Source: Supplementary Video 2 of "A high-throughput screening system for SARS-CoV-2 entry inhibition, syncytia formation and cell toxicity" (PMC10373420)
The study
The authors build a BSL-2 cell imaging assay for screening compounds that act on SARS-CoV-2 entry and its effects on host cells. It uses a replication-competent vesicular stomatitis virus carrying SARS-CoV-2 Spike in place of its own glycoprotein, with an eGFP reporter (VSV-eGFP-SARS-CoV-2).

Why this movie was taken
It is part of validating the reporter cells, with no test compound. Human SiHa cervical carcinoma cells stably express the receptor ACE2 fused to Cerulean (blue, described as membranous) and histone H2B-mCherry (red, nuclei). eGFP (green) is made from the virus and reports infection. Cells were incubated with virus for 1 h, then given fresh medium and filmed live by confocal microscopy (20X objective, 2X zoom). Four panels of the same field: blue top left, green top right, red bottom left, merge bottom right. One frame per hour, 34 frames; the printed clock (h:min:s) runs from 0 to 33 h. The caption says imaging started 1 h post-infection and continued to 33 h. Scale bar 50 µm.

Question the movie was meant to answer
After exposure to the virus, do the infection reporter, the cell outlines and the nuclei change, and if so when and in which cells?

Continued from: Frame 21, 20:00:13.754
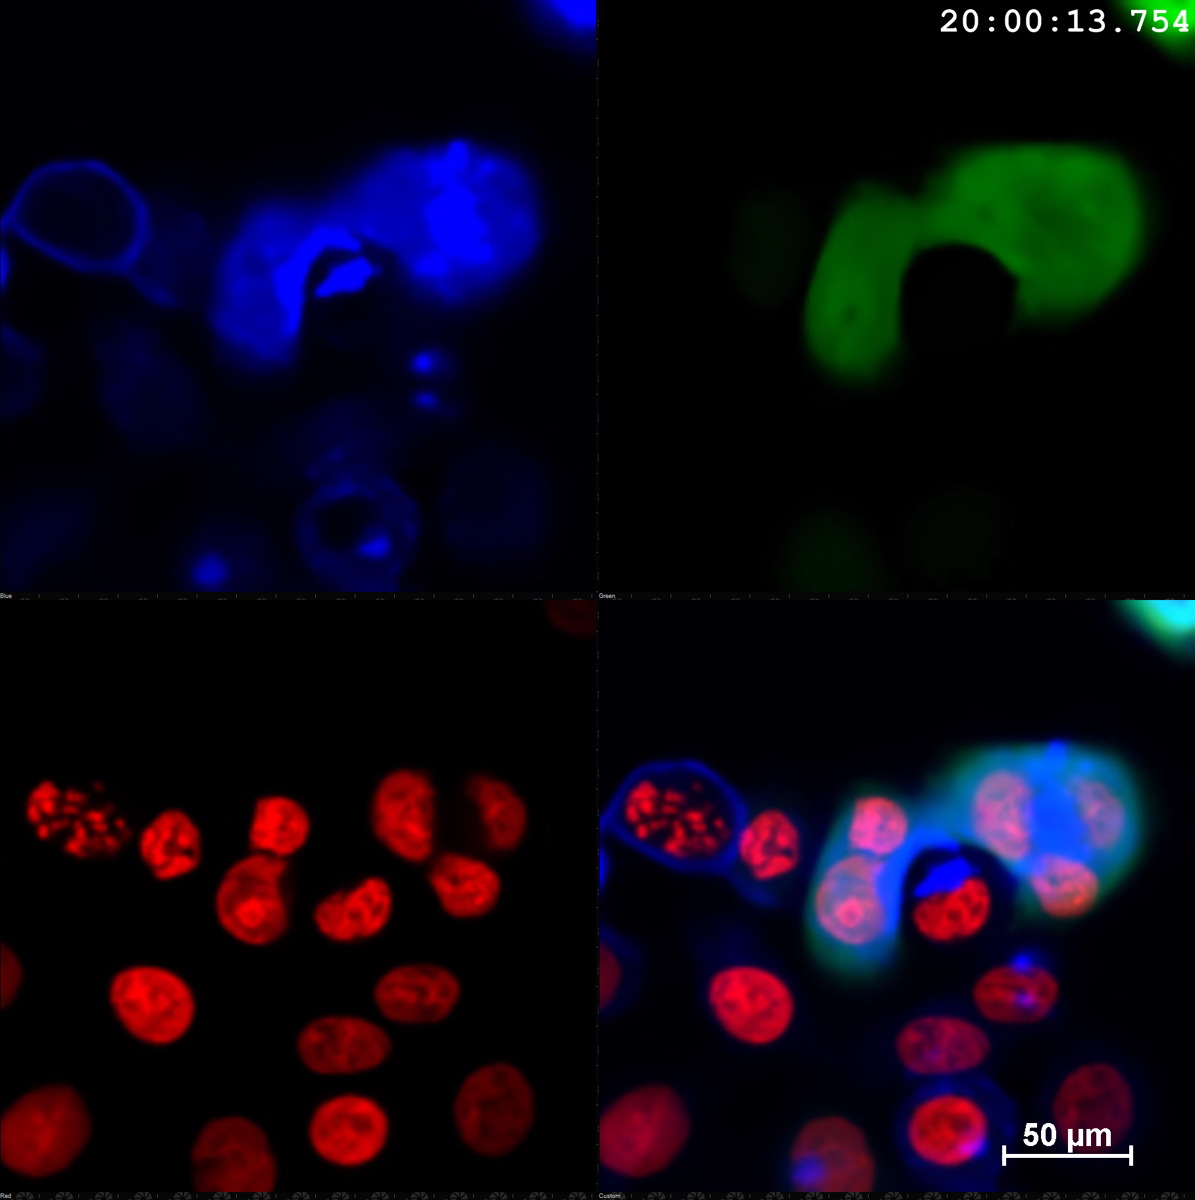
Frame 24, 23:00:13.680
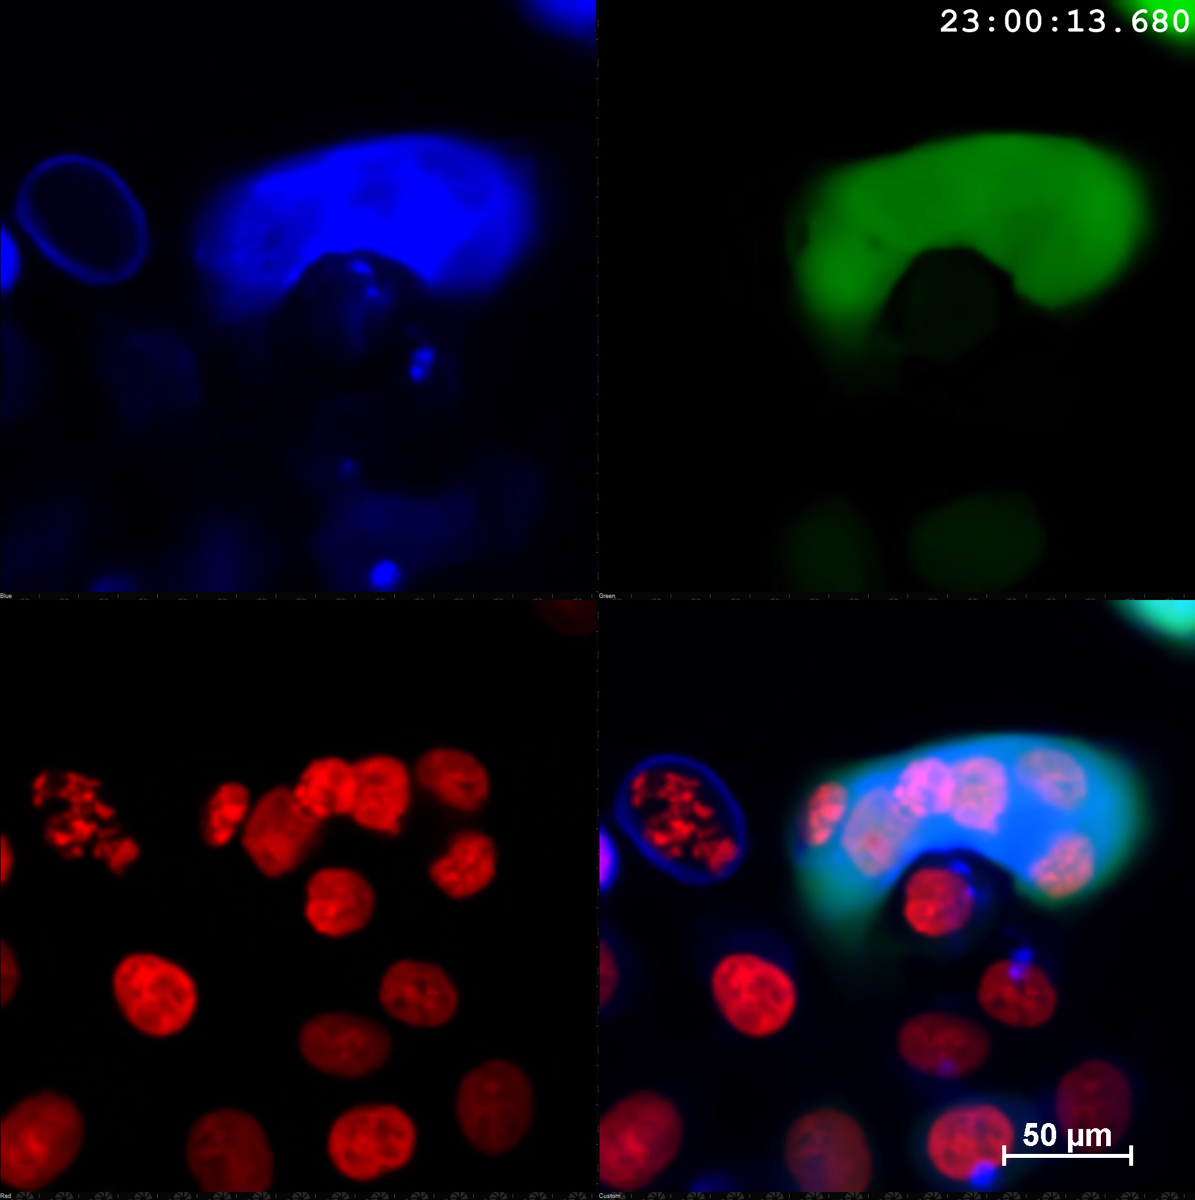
The syncytium takes in a third partner and pulls its parts into one compact body with six visible nuclei. The cell toward the stalled mitosis brightens from 20 to 22 h, still mostly behind a dark boundary. By 23 h its nucleus lies narrowed inside continuous eGFP-filled cytoplasm. The nuclei draw closer and two press together, but none visibly merge. Microtubule motors and cortical tension probably drive this gathering. The dense ACE2 pool persists and spreads between the nuclei as the body compacts, rather than dispersing. eGFP is equally bright inside and outside the pool, so it is real ACE2, although bleed-through probably adds to the weaker haze over the nuclei.

The sister daughter no longer counts as eGFP-dark. Faint reporter appears inside its outline from about 21–22 h, its packed ACE2 breaks into small spots, and its nucleus rounds up again. ACE2 internalisation may have delayed fusion, but evidently did not prevent infection.

Away from the cluster, the second lower-edge cell loses its ACE2 ring as eGFP rises, keeping one bright spot. The stalled cell, now separated from the syncytium by a gap, retains its rim and condensed chromosomes.

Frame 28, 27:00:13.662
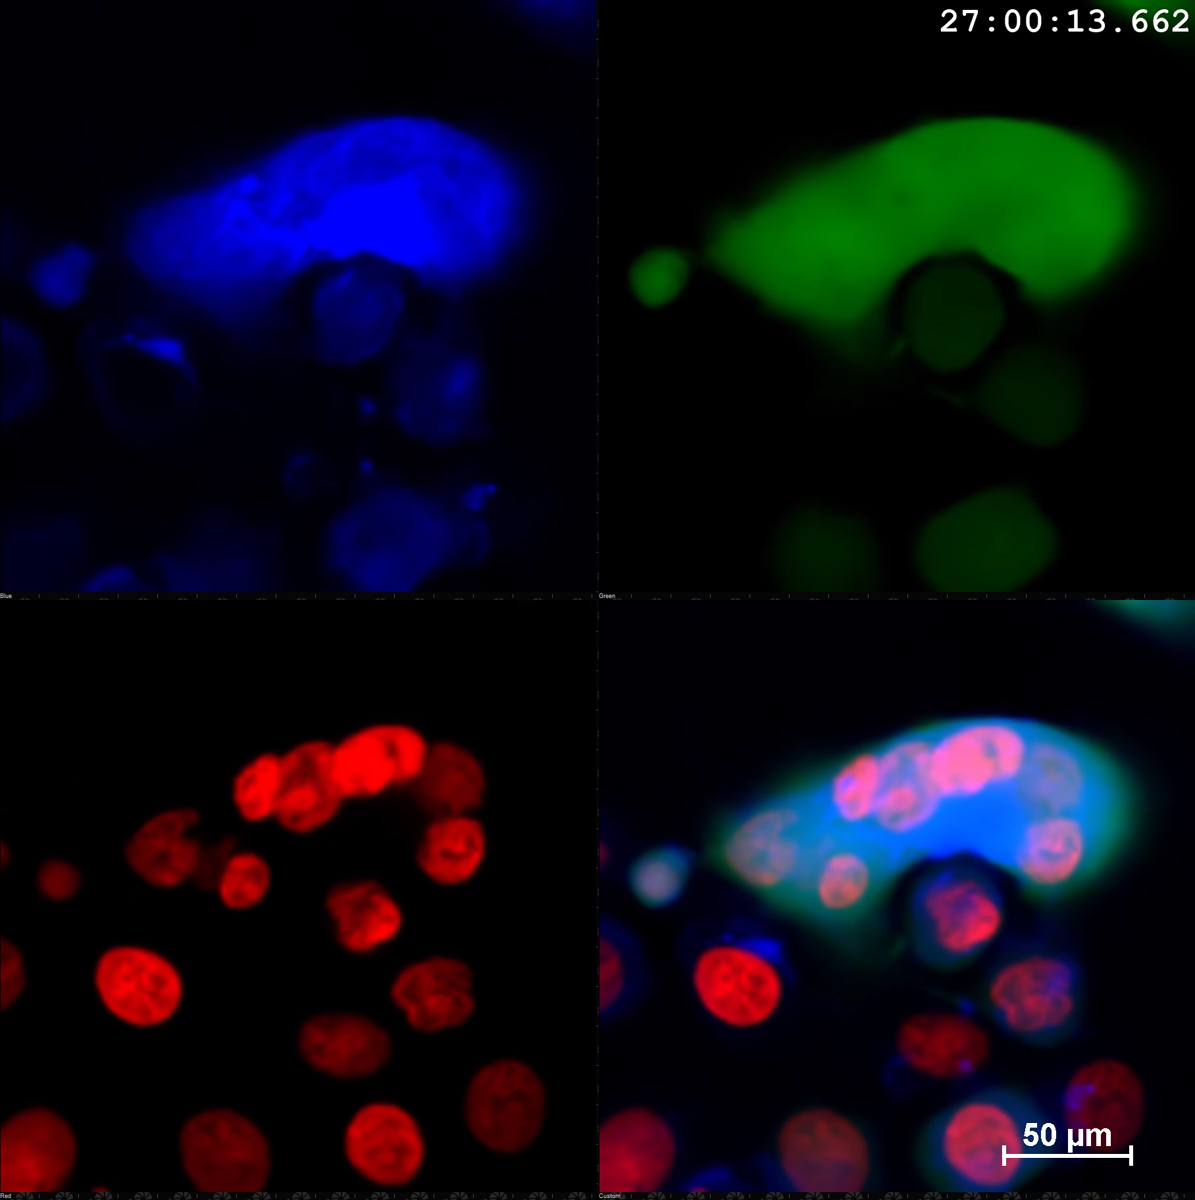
The stalled mitotic cell finally leaves mitosis, and the syncytium then absorbs most of it. Condensed chromosomes and an intact ACE2 rim persist at 24 h. By 25 h it has three lobes holding separate, smoother nuclei, without evident eGFP, which suggests mitotic slippage or multipolar exit with scattered chromosomes shared unequally. By 26 h all three lobes are bright and one is bridged to the syncytium. That jump within an hour points to cytoplasmic mixing, with the lobes probably still interconnected. By 27 h two nuclei lie inside the syncytium, now about eight in all, while a small eGFP-positive lobe remains outside. Respreading after mitosis probably restored contact with Spike on the syncytium.

The sister daughter brightens slowly but keeps its dark boundary, and its nucleus becomes irregular. Its lower neighbour turns faintly positive from 25 h, after ACE2 clustering, and its nucleus wrinkles. The bright-nucleus cell below the syncytium gathers ACE2 on the facing side without clear eGFP, perhaps early Spike engagement.

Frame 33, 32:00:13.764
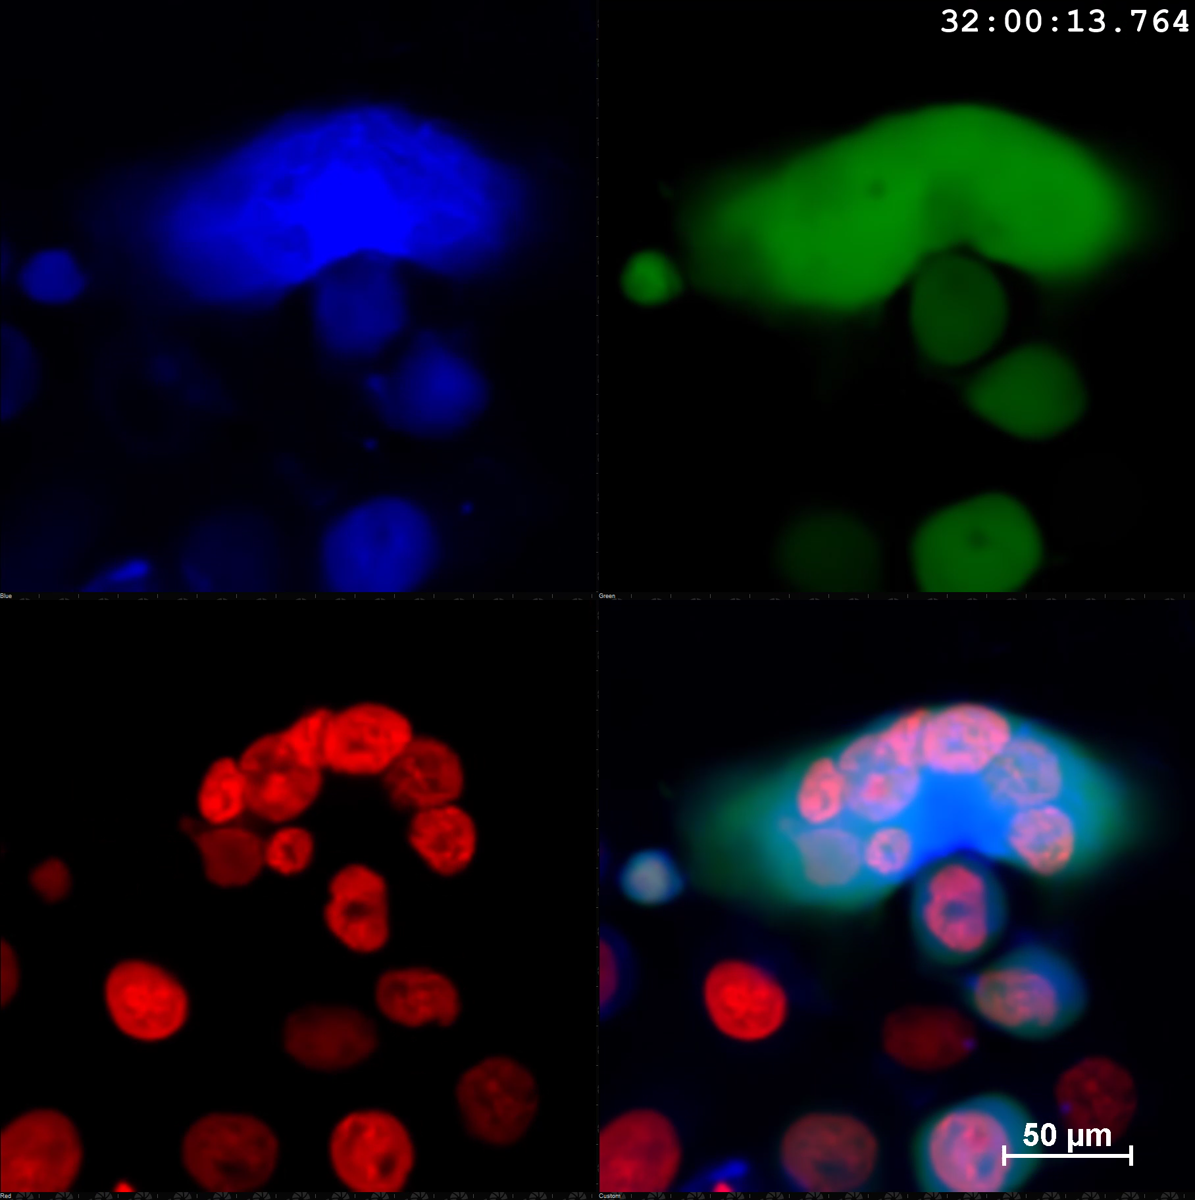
The syncytium has stopped gaining partners and is now arranging its contents. About eight nuclei form an arc around the central ACE2 mass as the two from the former stalled cell move inward, probably hauled by microtubule motors toward pooled centrosomes. Nuclei that overlapped at 27 h now resolve as separate outlines, so the cells have fused but their nuclei have not. The stalled cell's outer lobe stays separate, with eGFP and a small, faint nucleus.

Viral expression meanwhile builds gradually in the sister daughter and its lower neighbour. The brighter lower-edge cell also rises slowly, then gains more than half again between 31 and 32 h, either from faster expression or from mixing with a cell out of view. The other lower-edge cell hardly changes. In the rising cells the ACE2-channel signal turns diffuse and climbs with eGFP, so bleed-through is likely, and the first two cells' nuclei become indented. The sister daughter's gap to the syncytium narrows, but the eGFP step persists, so cytoplasm has not freely mixed.

The ACE2 patch in the bright-nucleus cell fades sharply at 28 h and the cell stays eGFP-dark. Any Spike engagement there was therefore brief or has left the optical section. No infected cell in view visibly lyses or fragments its chromatin.

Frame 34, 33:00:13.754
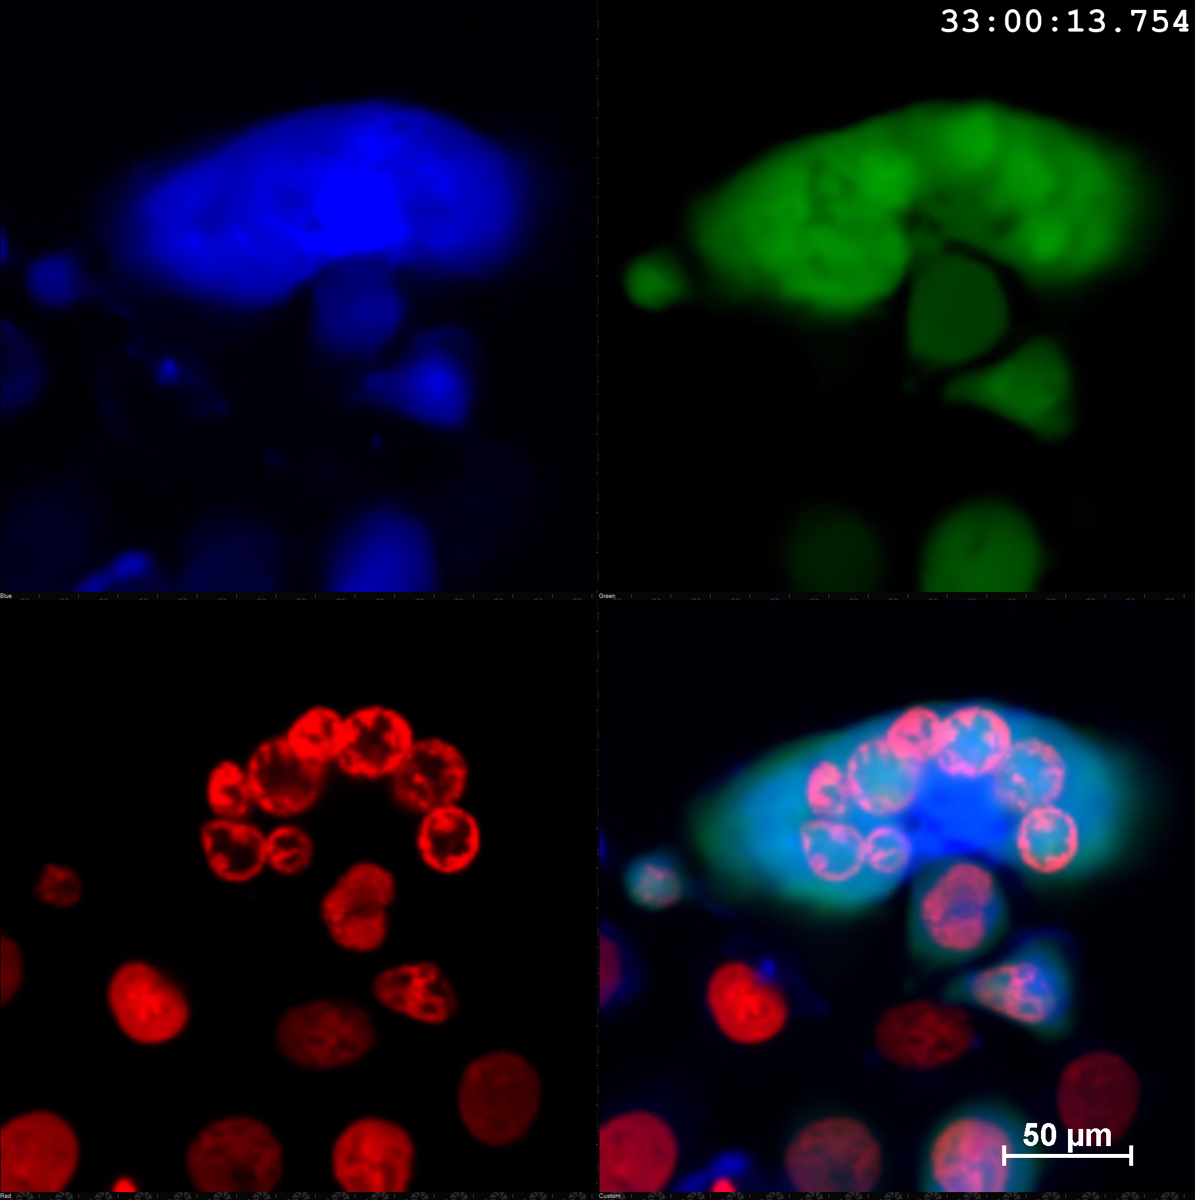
The infected syncytium now undergoes abrupt, collective chromatin collapse. Within one hour all eight or so nuclei round up, and H2B draws from textured interiors into coarse clumps and bright rims under the envelope. eGFP-dark cells keep evenly filled nuclei, so focus alone cannot explain this. Shared cytoplasm probably synchronises the nuclei through a common signal. Activated caspases are one candidate: Spike–ACE2 syncytia made without virus activate caspases and rupture (PMC8384103), and VSV matrix protein promotes apoptosis in mammalian cells (PMC3499822). Synchronous prophase-like condensation is the other, and the two may be linked, since HIV Env syncytia make an abortive entry into prophase before apoptosis (PMC4558497). The movie ends before either outcome shows.

The syncytium still holds eGFP, now mottled and brighter over the cleared nuclear interiors, so its membrane has not grossly ruptured. The sister daughter's lower neighbour also contracts to a wedge with clumped chromatin, suggesting that fusion into the syncytium is not required. The sister daughter and the brighter lower-edge cell, both eGFP-positive, lack such rings, so nuclear collapse comes late and unevenly, hours after the reporter and ACE2 redistribution. The bright-nucleus cell, still eGFP-dark, again shows an ACE2 patch on the side facing the syncytium, perhaps renewed Spike contact.

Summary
Spike-bearing virus uses ACE2 to enter SiHa cells, and infected cells then probably display Spike that engages ACE2 on their neighbours. At 0 h no cell shows eGFP and some are dividing. Viral gene expression is faint in one cell at 2 h and clear from 3 h; its ACE2 rim is no longer distinct by 5 h. From 6–10 h the cells touching it gather ACE2 into patches, probably by binding Spike, and they turn eGFP-positive from about 11–14 h. A large cell not touching it carries trace eGFP from about 10–11 h, probably a separate weak infection. Between 17 and 18 h the first cell dims as its neighbour brightens to the same level: their cytoplasms have mixed to form a syncytium. It takes in further partners at 20, 23 and 26 h, reaching about eight nuclei that arc around a dense ACE2 mass but do not visibly merge. Other cells gain eGFP slowly without fusing, through new virus, small pores or late primary infection. Some eGFP-dark cells divide until about 16 h. Between 32 and 33 h chromatin collapses into clumps and rims in every syncytial nucleus, possibly the start of cell death.

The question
Yes, all three readouts change, and the movie answers when and where clearly for this field. eGFP appears from 2–3 h and becomes strong mainly in neighbours of the first infected cell (10, 20 h), with separate positive cells at the lower edge from 16–18 h. ACE2 outlines change before reporter onset in several cells, but one partner kept its rim while faintly positive. Nuclei first crowd and deform; collapse comes only at 33 h, in the syncytium and one unfused infected cell. The cause is answered partly. This field has no mock infection, but the study's uninfected movie shows cells dividing, keeping ACE2 outlines and forming no syncytia over 21 h. The apparent loss of outlines inside the syncytium is less secure. The ACE2 channel saturates there and its nuclear haze rises with eGFP, whereas a syncytium in the study's infected control movie keeps an ACE2 rim around a central mass. This movie ends before death is confirmed.

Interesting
First, one daughter cell packed its ACE2 internally and stayed unfused to 33 h though nearly surrounded by the syncytium. Receptor loss might protect against fusion but not infection. The observation is firm, the cause uncertain. Surface ACE2 staining, endocytosis inhibitors and Spike-blocking antibody would test it.

Second, syncytial nuclei collapsed together within an hour, while two infected but unfused cells did not. Shared cytoplasm may spread a caspase signal or a mitotic one; in HIV Env syncytia, abortive prophase precedes apoptosis (PMC4558497). I am confident of the synchrony, less so of death. A caspase reporter, caspase inhibitor, phospho-histone H3 staining and longer filming at shorter intervals would separate these.

Third, a cell held in mitosis for at least 24 h kept its ACE2 rim, then was mostly absorbed within about two hours of exit. Mitotic rounding may resist fusion, but a gap also separated it from the syncytium, so this is tentative. Co-culturing arrested and interphase ACE2 cells with Spike-expressing cells, at matched contact, would test it.

